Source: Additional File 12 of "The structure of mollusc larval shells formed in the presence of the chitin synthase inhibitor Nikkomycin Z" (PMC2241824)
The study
The authors rear larvae of the marine mussel Mytilus galloprovincialis in seawater containing Nikkomycin Z, a competitive inhibitor of chitin synthase, and examine living larvae and their extracted shells to test what chitin synthesis does in larval shell formation.

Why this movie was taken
It documents the behaviour and appearance of living 8-day larvae after 6 days in Nikkomycin Z (added on day 2 after fertilization; tests used 5 or 10 µM, the dose for this clip is not stated). Untreated larvae of the same age are in a separate file. Larvae were filmed directly in the culture dish, with phytoplankton as food, on an inverted light microscope (32× objective) with a colour video camera. No fluorescent marker; colours are not a reporter. Single panel, no labels, clock or scale bar; frame interval and scale are not given. Larvae can move, and whether the clip joins several shots is not stated.

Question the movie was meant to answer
How do treated larvae move, and what do the size and outline of their shells, including the hinge and the edges, look like?

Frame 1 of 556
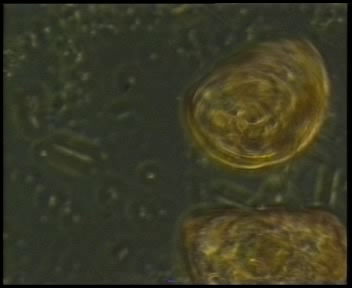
These are mussel veligers at the D-shell stage, when two valves joined along a straight dorsal hinge enclose the gut, the retractor muscles and the velum, the ciliated lobe used to swim and gather algae. Mantle tissue lays down an organic matrix and calcium carbonate at the free valve margins, so the shell normally widens as the body grows. Chitin is part of that matrix. In molluscs its synthase carries a myosin-like domain, which may link secretion to the cytoskeleton of the shell-forming cells. Nikkomycin Z competes with the enzyme's substrate; since it was added on day 2, probably after the first shell was already outlined, it mainly tests later growth, the hinge and the edges.

Two larvae lie among algal cells and debris. The lower one, partly out of view, presents a long, nearly straight edge with a slight dip, probably its hinge, so the basic D plan has survived. The upper one lies tilted, its rounded margin doubled by an inner contour that could be the second valve's rim or a growth line. Soft tissue fills much of its shell, and no extended velum is clear, so it may be withdrawn. Tilt makes its outline an unsafe measure of deformity, and one frame cannot show whether either larva is moving.

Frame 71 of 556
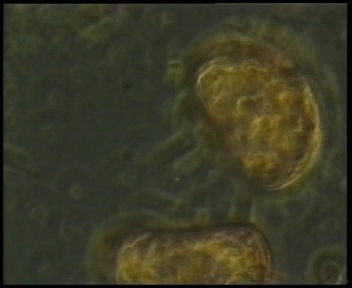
The upper larva is alive, and its velar cilia are working. Fine, hair-like projections stand out from its curved margin and change their pattern from one frame to the next, while the straight edge opposite stays bare. They are probably long cilia of the velum reaching out through the valve gape, so the larva is not withdrawn and its straight edge is its dorsal hinge.

Thrust from this velum turns the animal. It rolls from its tilted pose into a side-on D profile as its hinge swings through about 50 degrees, holds that heading for roughly thirty frames, then turns on in the same direction and tips obliquely. It also travels about half a shell length relative to the lower larva and the algae. The lower larva drives no locomotion: it shifts together with the algae around it, so the field moved.

As the upper larva rolls, its doubled rim merges into a mostly single contour, favouring two offset valve rims over a growth line. Both shells therefore retain a recognisable D form after treatment. Without scale or untreated siblings, growth inhibition cannot be judged, and the tilt and focus shift still limit reading of the hinge and edges.

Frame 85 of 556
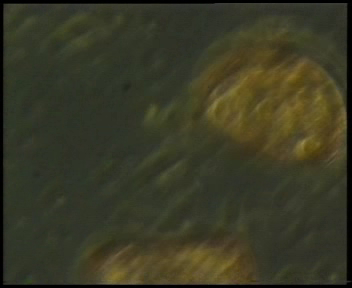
The upper larva is still driving its own rotation, now faster. Its straight, probably hinge edge swings on through about 45 degrees in the same direction as before and the shell moves away from the nearby algae, while the lower larva and most of the algae hold still until just before the end. The turn is smooth, with no sudden jerk like a valve snap. The rounded masses inside, probably stomach and digestive gland, stay roughly in register with the shell, so the whole animal turns as a unit. This fits steady ciliary thrust better than muscle contraction; the velar cilia seen earlier are now only a blurred fringe beyond the free margin.

One algal cell beside the shell tumbles and drifts in the same sense as the turn while its neighbours stay put. It is probably carried by water the larva stirs, though the alga could also be swimming. No capture is visible.

The final streaking affects both larvae and the algae alike, so it is field motion rather than a burst of swimming, and it hides fine defects of hinge or margin.

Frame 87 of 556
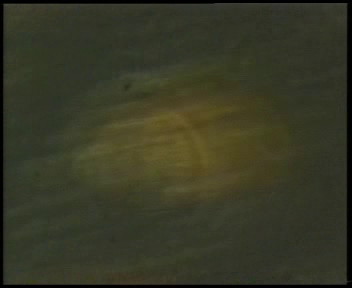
Neither larva shows a new behaviour of its own over these two frames. The upper larva, the lower larva and the algae all streak along the same path at once, and the lower animal is almost carried out of view, so the dish was moved under the lens. A larva swimming on its velum would instead move past the algae, as the upper one did earlier. Its hinge edge keeps about the same slant in the first part of the shift, giving no sign of further active turning. After that, the smear is too strong to tell whether its cilia are still turning it.

The pale arc that now seems to cross the middle of the upper larva is probably its curved shell margin caught within the smear, not a new growth line or a crack in a valve weakened by low chitin. This interval therefore says nothing new about how Nikkomycin Z affected the hinge or edges.

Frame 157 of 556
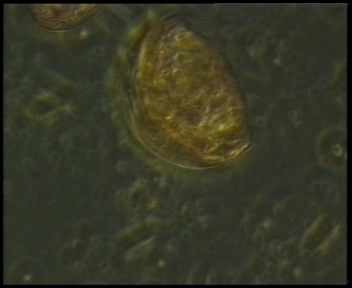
The upper larva, kept in view through the dish shift, goes on spinning in the direction it turned before. Its hinge edge sweeps through about 130 degrees, more than a third of a turn, in similar steps, while nearby elongated algae keep their orientation, so the rotation is the animal's own. Pivoting with only a small displacement suggests ciliary thrust acting off-centre, perhaps because the tilted shell rests on or drags along the dish floor. Whether Nikkomycin Z contributes cannot be judged without controls.

A fringe stays opposite the hinge through the turn and so travels with the larva. Where focus is best, it breaks up into short, fine hairs standing out from the free margin. It is therefore probably the ciliated edge of the velum projecting a little way from the gape, although its beat cannot be followed.

The hinge side looks slightly indented early, then bulges as the larva rolls and focus changes. That probably reflects the domed valve coming into profile, so neither outline alone shows a hinge defect. The curved margin, where sharp, looks continuous, without an obvious break. Another larva, only partly in view at the edge of the field, moves mostly with the algae.

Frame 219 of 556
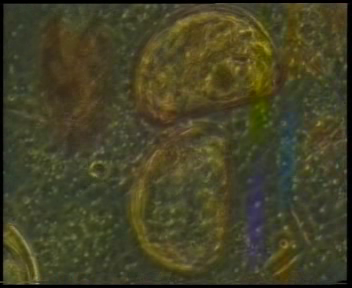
The spinning larva carries its hinge edge on in the same direction, then slows its turn and mostly rolls, so its outline becomes rounder while nearby algae hold their places. Velar cilia again stand out as fine hairs from its free margin, where they reach through the valve gape. They support ciliary propulsion, although their beat cannot be followed. The changing roll, rather than shell growth, explains the rounder form.

The lower larva comes back into view as the dish is moved. It lies beneath the same cluster of rod-shaped algae as at the start, with its hinge still facing that way and tilted by only a few degrees, so it has stayed on its spot while its neighbour turned.

The view then jumps to what are probably other larvae, so their new poses are not the continued turn. The upper one shows a nearly straight hinge, a rounded margin with several contours and a dark internal mass, probably stomach or digestive gland. Its hinge survives without an obvious notch at this focus. The shell below keeps a D outline but looks pale and hollow; it may be the empty shell of a dead larva, though image residue from the jump makes that uncertain, and a death could not be pinned on Nikkomycin Z.

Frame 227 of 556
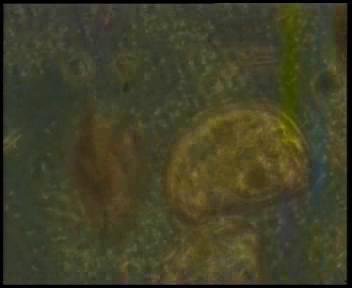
The intact larva rests, in contrast to the earlier spinner. Its hinge keeps the same slant and its dark internal mass, probably stomach or digestive gland, stays in the same place within the shell. It shows no swimming or rolling against the debris before everything streaks together, meaning the dish was moved again, and it comes out in the same pose. It has probably withdrawn its velum and closed its valves. A short rest like this does not show a motor defect from Nikkomycin Z, and without visible cilia or gut movement the animal cannot be called alive or dead.

The pale shell beneath it keeps its D outline and hollow look over several frames and then shifts with the field, so it is a real object and not residue of the jump, as I had allowed. With no gut mass inside, it is probably the empty shell of a dead larva, its mineralised valves outlasting the tissue. The cause of death remains unknown.

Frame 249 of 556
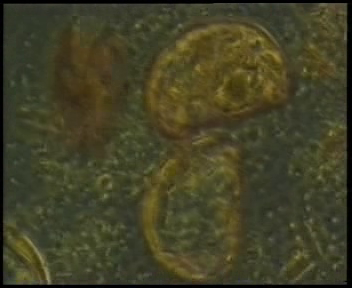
The intact larva does not swim, but it is probably alive. It keeps the same pose beside the empty shell while both shift with the surrounding debris, so the dish moved and the animal stayed. Its round internal mass, probably a stomach perhaps holding algae, keeps its place in the shell. In a steady stretch, that mass and a tissue patch nearer the free margin flicker faintly from frame to frame, more than the empty shell does; this hints at ciliary or gut movement inside, though no beat can be followed.

The neighbouring shell, now wholly in view, supports the earlier reading that it is empty: the grainy background shows through its middle, with no gut, muscle or velum. It still has one nearly straight side, probably the hinge, and a continuous curved margin. The double contour along that margin may be two offset valves still joined at the hinge, or one domed valve's thick edge. It is about as long as its neighbour, so this larva probably reached a similar shell size before dying. Its narrower form could be tilt or altered growth under Nikkomycin Z. The intact hinge edge looks slightly dipped near one end, but one viewing angle cannot establish a defect.

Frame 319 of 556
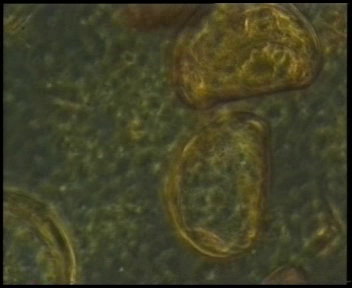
A larva swims off from beside the intact one. This darker body, out of focus and not yet discussed, is seen edge-on, with two bulging valves meeting at a notch, probably the dorsal groove between them. From its opposite, narrow end fine hairs project when it comes into better focus; they are probably velar cilia reaching out of the gape. It edges closer at first, then passes along the intact larva's flank and is nearly out of view by the end, moving on after the shells and algae have stopped shifting with the dish.

The intact larva does not swim, but it now looks alive. While its shell outline holds still, its round stomach and a second patch nearer the free margin flicker from frame to frame, about two and a half times as strongly as the empty shell beside it. Beating cilia of the gut and of a withdrawn velum would explain this. As the swimmer passes, its hinge turns by several degrees and a gap opens between it and the empty shell. Contact, stirred water or the simultaneous jolt of the dish could each have done this.

With sharper focus the intact hinge looks straighter, so the dip noted earlier was at least partly focus or tilt. The empty shell's doubled margin shows no obvious break, which fits two offset valves but cannot exclude finer Nikkomycin Z defects.

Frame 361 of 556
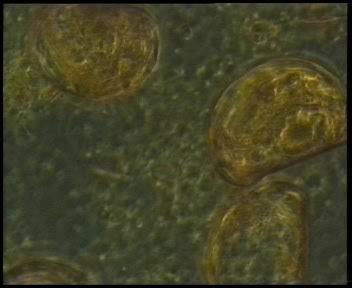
The larva that passed along the intact one keeps swimming. It moves steadily away while the empty shell and nearby debris keep their spacing, and it rolls from a notched, edge-on shape into a rounded form with nested shell contours and granular contents. Velar cilia, glimpsed earlier at its gape, probably drive it, so this treated animal can both travel and roll.

The intact larva holds still at first, then turns by about ten degrees in a brief swing and stays there. The swing is opposite to its earlier small turn and brings its hinge corner back down against the empty shell, closing the gap between them; the gut mass turns with the shell. The turn comes during a shift of the dish, and another dark, blurred body lies past its far flank at about that time, so a jolt or stirred water could have pushed it as easily as its own effort. Its stomach and a second tissue patch still flicker within a steady outline, so it is probably alive whatever turned it.

Its curved margin looks continuous. The dip near one hinge end is visible again after the turn, so it still depends on viewing angle and is not clear evidence of a Nikkomycin Z defect.

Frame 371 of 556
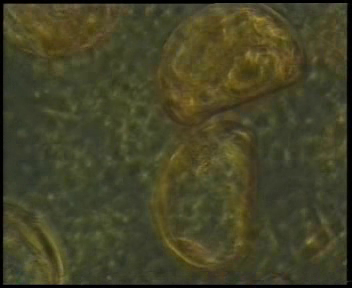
The intact larva stays at rest in its newly turned pose. Its hinge slant, its gut mass and its contact corner with the empty shell hold steady while both shift with the debris, so the dish was moved. The motion smear hides any movement inside it this time. The swimmer shifts less than the debris, by roughly a seventh of a shell length; ciliary swimming or passive lag of a suspended animal in moving water would both fit.

The empty shell, again wholly in view, keeps a D form with one nearly straight side and a continuous curved margin. A small brownish lens lies inside one end and fine grainy material near the other. These are probably tissue remnants or trapped detritus, a slight correction to calling it wholly bare, though the lens could be part of the second valve.

Another shell, only partly in view, moves with the field and shows several nested, unbroken margin contours, either growth lines or offset valve rims. No edge defect attributable to Nikkomycin Z is evident.

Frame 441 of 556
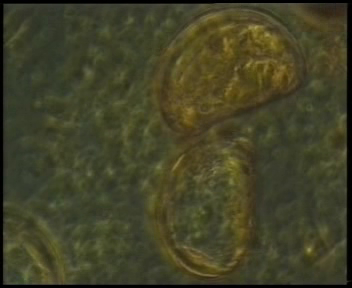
The swimmer is still under way and turns back toward the resting larva. It passes close along its curved margin, then moves off out of view while the two settled shells keep their spacing. On the way it changes from a rounded form with nested contours to a narrower, notched profile, so it rolls as it travels, probably on velar cilia. This treated animal can therefore change course and roll. The dark body that appears beyond the resting larva's far flank at the end is probably another larva, since the swimmer had left on the opposite side only a few frames before.

The resting larva keeps its hinge slant despite the close pass, but it is active inside. While its outline and the empty shell stay steady, its stomach wall and a tissue patch nearer the free margin flicker continually, as beating cilia of gut and withdrawn velum would. The slower change, in which the round gut mass gives way to streaky tissue, reappears and fades again, follows the focus and so is depth. The streaks could be retractor muscle or folded velum. At this focus a clear rim separates tissue from a smooth, continuous outer margin, and the hinge dip is slight.

The empty shell's brownish lens now runs into its inner contour, favouring part of a second valve over tissue remnants.

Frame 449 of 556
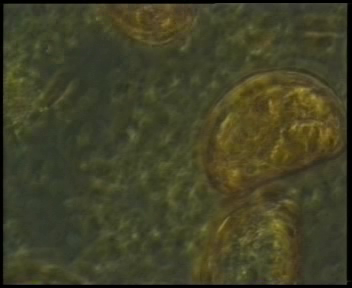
The resting larva does not swim, and what movement it shows is internal. Its hinge slant, its contact corner with the empty shell and the streaky tissue inside stay the same while both shells shift together, so the dish was moved again. The renewed contact survives the move, which suggests both lie on the dish floor, perhaps held by mucus or detritus. Before the shift, its stomach region and a second tissue patch still flicker more than the empty shell, so it is probably alive; the streaks keep their pattern without contracting.

The dark body beyond its far flank slips almost out of view before the dish moves, which supports an animal swimming in the water above. A rounded body with nested contours and granular contents then comes partly into view on the other side. It is probably the earlier swimmer, because it reappears almost where that animal left the view, measured from the resting larva, and has the same rounded form. Over these few frames it only shifts with the field.

The resting larva's free margin again looks smooth and continuous, so no edge defect from Nikkomycin Z is evident.

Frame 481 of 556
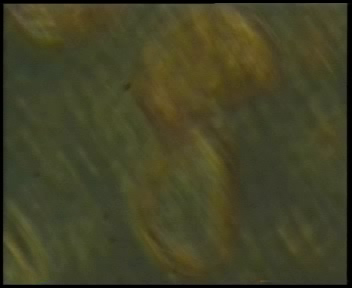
The rounded larva, probably the earlier swimmer, spins beside the resting one. Once wholly in view, it swings its indented, probably hinge edge through roughly 60 degrees in one direction and draws about a quarter of a shell length nearer the resting larva, which keeps its slant. The smooth turn fits off-centre velar thrust, as in the first spinner, although no cilia are resolved on this animal.

Its broad hinge-side dip travels with the shell but flattens partway through. The dip could be a real hinge indentation or the gap between two domed valves seen obliquely, as in the edge-on larva earlier; changing tilt prevents assigning it to Nikkomycin Z.

The resting larva's streaky tissue shows no contraction, and its outer margin stays smooth and continuous. It still touches the empty shell as the dish moves again at the end, supporting adhesion or settlement on the floor.

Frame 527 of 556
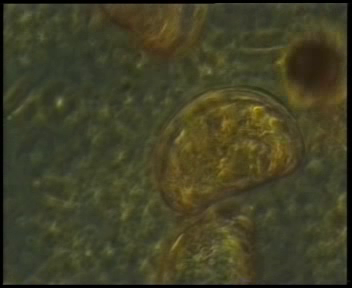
The spinner now swims past and away from the resting larva. It moves along the resting animal's curved margin and withdraws from it by roughly half a shell length, even while a dish shift carries both animals in the opposite direction, and turns from a broad shape with nested contours to a narrower, tapered one. Velar cilia probably supply the thrust, so this treated animal can both spin in place and travel.

A second animal crosses above them. Early on, a dark, blurred body comes in past the resting larva's far flank, sweeps over its curved margin and goes on over the spinner, covering more than a shell length in about ten frames without moving either. A dense round body appears near the free margin at the end. Both are probably larvae swimming above the focal plane, perhaps the same animal. The fuzzy fringe could be velum or defocus.

The resting larva keeps its pose and its contact with the empty shell. Its granular gut tissue comes into sharper view and, with the field steady, flickers more than its own outer margin or the empty shell, so it is probably still alive. Several continuous contours, growth lines or offset valve rims, follow its free margin. The hinge looks gently concave across several in-focus views, so a real indentation is now more plausible, but without controls it cannot be assigned to Nikkomycin Z.

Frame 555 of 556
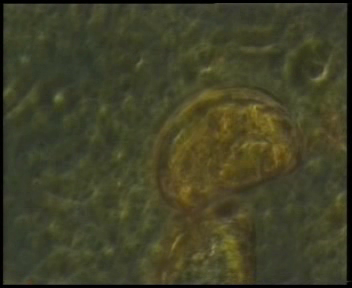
A treated larva is swimming briskly above the resting one. The dense round body sweeps across the hinge-side half of the resting shell, out past the opposite end and then curves back toward the free-margin side until it leaves the view, covering nearly three shell lengths in under twenty frames at a fairly even pace. It dims the shell without displacing it, as an animal higher in the light path would. Mussel veligers often swim in helices driven by velar cilia, which would fit this arc, though no cilia are resolved. The former spinner also slips out of view.

The resting larva keeps its pose and contact with the empty shell. This pass, unlike whatever caused its earlier ten-degree swing, does not turn it. A rounded compartment near the hinge, probably stomach, sharpens and then softens with the focus. Faint flicker continues within the tissue, weaker than before, in keeping with a living animal at rest.

At sharpest focus its free margin is continuous and its hinge nearly straight, dipping mainly toward the empty shell. That shallow indentation looks real, but untreated siblings are needed to attribute it to Nikkomycin Z.

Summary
Mussel veligers swim with a ciliated velum and enlarge two hinged valves by mantle secretion at the free margins; chitin is part of the matrix being mineralised. Shell growth itself is not seen in this clip. Early on, one treated larva with velar cilia visible at its free margin turns on the spot: its hinge swings about 50 degrees, pauses, and turns on in the same direction (frames 1–85), then sweeps a further 130 degrees or so (87–157) before the animal mostly rolls (157–215). A neighbour keeps its place throughout. The view then jumps (216) to a tissue-filled larva resting beside a probably empty shell. It turns several degrees, then about ten degrees back, each time as the dish moves (302–346), yet its stomach and a second tissue patch flicker within a steady outline, so it is probably alive. Around it other treated larvae stay active: one, first seen edge-on with cilia at its gape, swims off, rolls, reverses course, and probably returns to spin and travel away (286–539); dark bodies, probably larvae, cross above the resting animal (484–498, 523–545). Frame intervals are unknown, so speeds cannot be given.

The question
Partly answered. Some treated larvae roll, spin, change course and swim smoothly; two others stay where they lie, one from start to at least frame 215, the other from 216 to the end with movement only inside. Untreated larvae of the same age, in the separate file, also include both swimmers and animals lying still, so rest alone is no sign of treatment. Treated shells keep a D form with a nearly straight hinge and a continuous, rounded margin without obvious breaks. If magnification is equal, the first spinner is about a tenth shorter than two untreated larvae, while its neighbour is about as long; too few animals to show reduced growth. The resting larva's hinge dips slightly (441, 555), but dipped hinge outlines also occur among the untreated larvae. In this species a concave hinge can be laid down in the organic matrix by 35 hours (PMC6304040), before the drug was added. No hinge or edge defect can therefore be attributed to Nikkomycin Z from this clip.

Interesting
1. The early swimmer turns through roughly 300 degrees in one direction with little displacement (1–204), while later ones travel. Off-centre thrust, contact with the floor or an uneven velum could explain this. I am confident of the spinning but not its cause. High-speed imaging of cilia in treated and control larvae, on and off the floor, would test it.

2. The resting larva touches the empty shell until about frame 302, is separated by a small gap to 343, then regains contact and keeps it through repeated dish shifts (346–555). Mucus, detritus or simple settling could hold them together. The break shows that any bond was weak at first; adhesion is a guess. Gentle flow and mucus staining would test it.

3. The resting larva's tissue flickers in two patches, in steady stretches up to about two and a half times as strongly as the empty shell (286–297, 324–340, 373–380, 517–522). Cilia of the gut and of a withdrawn velum are the likely source. I am fairly sure that something moves and less sure what. Faster imaging at higher magnification, with a vital dye, would decide.

